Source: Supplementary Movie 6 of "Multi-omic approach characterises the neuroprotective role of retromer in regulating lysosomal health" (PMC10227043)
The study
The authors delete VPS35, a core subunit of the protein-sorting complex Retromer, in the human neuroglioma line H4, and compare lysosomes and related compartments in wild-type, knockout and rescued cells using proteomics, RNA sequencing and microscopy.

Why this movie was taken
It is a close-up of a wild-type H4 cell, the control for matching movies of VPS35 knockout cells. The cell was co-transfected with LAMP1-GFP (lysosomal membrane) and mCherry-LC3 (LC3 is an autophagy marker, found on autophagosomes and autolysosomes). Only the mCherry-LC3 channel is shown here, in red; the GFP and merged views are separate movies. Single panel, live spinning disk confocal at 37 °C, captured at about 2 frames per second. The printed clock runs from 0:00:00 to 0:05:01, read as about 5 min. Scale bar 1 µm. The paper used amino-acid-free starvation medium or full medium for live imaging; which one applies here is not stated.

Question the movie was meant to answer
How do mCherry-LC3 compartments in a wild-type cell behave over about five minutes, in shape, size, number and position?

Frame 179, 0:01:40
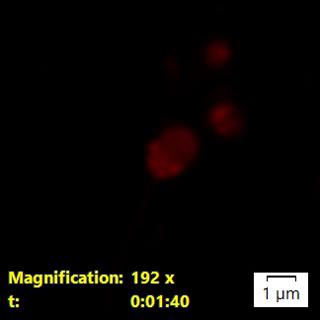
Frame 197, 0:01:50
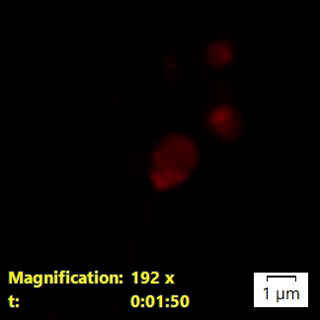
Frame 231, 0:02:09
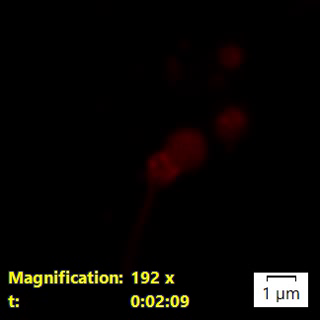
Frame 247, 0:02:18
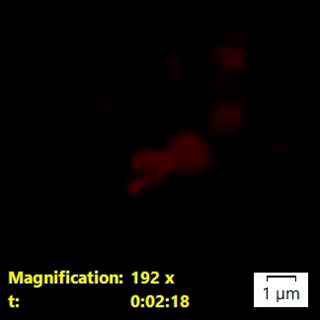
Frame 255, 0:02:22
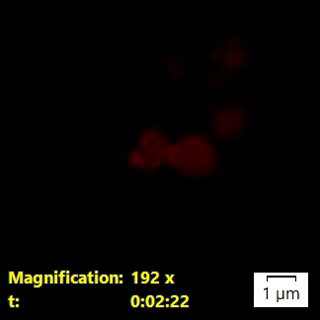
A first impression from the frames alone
Most tubules and pull sites emerge at or near the patchy, LAMP1-rich region. Seen: the first tail and the later bright tubule leave the foci-bearing end, and the side corner at 1:43 lies in the patchy region. Earlier notes using the matching LAMP1-GFP movie place the second tubule's bud (about 2:23), the third tubule (2:57–3:07) and the 1:43 corner at the LAMP1-rich body. Inference: this region may be a specialised exit site enriched in lipids, coats or motor adaptors, and not merely carried there by pull. The smooth-lobe corner near 3:19 is an exception and has no visible thread.

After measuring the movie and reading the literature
Lysosome tubules often leave near a LAMP1-bright knob
In one compartment of one living cell, four of eight outgrowths (three tubules and a vesicle) began nearer than average to a knob rich in a lysosomal membrane protein, but a long tubule and three short outgrowths did not, and the knob itself was swinging just as two of the tubules appeared, so it may be dragged there.

Two needed tests failed or could not be run. No second tubulating compartment could be scored, so everything rests on one autolysosome in one cell. And the timing test went against a pre-placed exit site.

The compartment has a smooth lobe and a smaller body about 2.5 times brighter for LAMP1. Channels are frame-locked. Of eight outgrowths, four began nearer the body than average: a vesicle leaving the 1:43 corner (frames 189-191), the second tubule (253-257), the third (from 314) and a late branch near frame 500. Their bases lie 0.15-0.33 µm away, mean rim rank 0.21, P 0.02-0.06 over five settings.

The other four go against the claim. The first tail, whose onset was not filmed, has a base 0.6-0.9 µm from the body at the start. At 2:41-2:47 the body is about 1 µm away on the far side, yet this tail re-extends. A bud, a contact and the corner near 3:19 all sit on the smooth lobe. With all eight counted the preference vanishes (P about 0.5). Some of these short outgrowths may be docking: a LAMP1 vesicle meets the corner at frame 313, though the corner is visible from 308.

"Patchy" and "LAMP1-rich" should also be separated. Bright mCherry and body centroids are 0.3-0.6 µm apart, and the tubule and vesicle bases are no closer to mCherry foci than random rim points. The same measure does detect the one focus seen at tubule 2's base at frames 290-300.

Does the body choose the site, or is it carried? In the 3 s before tubules 2 and 3 appear it turns by 31° and 48°, the 97th and 99th percentile for this movie; before the 1:43 corner it does not turn. Early pull on the body would give this for the two tubules. A second compartment with a bright body made no long tubule in 56 sampled frames, so the body is not sufficient. A docked lysosome is also possible. Motors, coats and lipids are untested.

The paper's Fig. 7d shows this compartment and marks its tubules without comment on the body. Supplementary Fig. 10 is mixed by eye. Local budding sites on autolysosomes are known from WHAMM and actin imaging, and PI(4,5)P2 microdomains recruiting clathrin and KIF5B are already proposed. What remains new is small: a mobile LAMP1-dense lobe as a frequent starting place, in one compartment.

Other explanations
The rivals overlap, so probabilities do not sum to one.

1. The LAMP1-rich lobe is a specialised exit site. For: near-body onsets, 4 of 8; the body is present before each. Against: 4 of 8 elsewhere; the first tail re-extends with the body on the far side; the second bright-bodied compartment makes no long tubule in 56 sampled frames; turning just before onset. No molecular marker. About 0.15.

2. No real preference: four picked events, one organelle. For: P about 0.5 with all eight. Against: the three other outgrowths on the smooth lobe are short and may be dockings. About 0.25.

3. The knob is a separate, docked lysosome that tubulates itself. For: sharp boundary, high LAMP1, second two-part compartment. Against: it flattens along the lobe (frames 285-300) and carries mCherry at about lobe level (ratio 0.96-1.41). Not excluded. About 0.15.

4. Smooth-lobe outgrowths are docking vesicles. For: a vesicle meets the right corner at 313; a rod passes the top pole at 131, before the bud. Against: the corner is already visible at 308. About 0.5 for at least one of the three.

5. Artefact: channel mismatch, repeated frames and thresholds were checked and do not explain the distances. Single-plane focus is uncontrolled. Under 0.1.

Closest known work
Nearest: PMC6697732 (WHAMM; opened, passages). Live imaging shows actin puncta at the budding site on the autolysosome body and WHAMM at the base of a new reformation tubule. Same: tubules start at a locally marked site. Differs: marked by actin/WHAMM, not LAMP1 density; no mobile lobe, no rim statistics in the passages read.

PMC7773396 (INPP5K; opened, passages): states that PI(4,5)P2 microdomains on autolysosomes recruit AP-2/clathrin, KIF5B and WHAMM to form tubules (citing Rong 2012 and Du 2016, not found in the searches and not opened). So the reader's mechanism is already in print.

PMC10002637 (RME-8; opened, passages): tubules drawn from buds on the autolysosome membrane; microdomains on sorting endosomes. No LAMP1-rich base in the passages read.

PMC11188082 (JIP4/RILPL1; abstract only): motor-driven lysosomal tubulation.

Left as new: only the LAMP1-dense mobile lobe as a frequent starting place, in one compartment.

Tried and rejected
A check printed nothing; a check locked onto the printed clock text; neither is used, and a check is the corrected run.
mCherry foci as site marker: rejected with two masks.
Pre-placed body: not supported for tubules 2 and 3, as the body was turning fast just before onset.
Second compartment, sampled every 5th frame: no long tubule. KO Movie 11: none to score.
Membrane reserve: the body's share of GFP fell from 0.30 to 0.22 as tubule 2 grew and was 0.28 later, but the first tail changed too, so this is not proof.

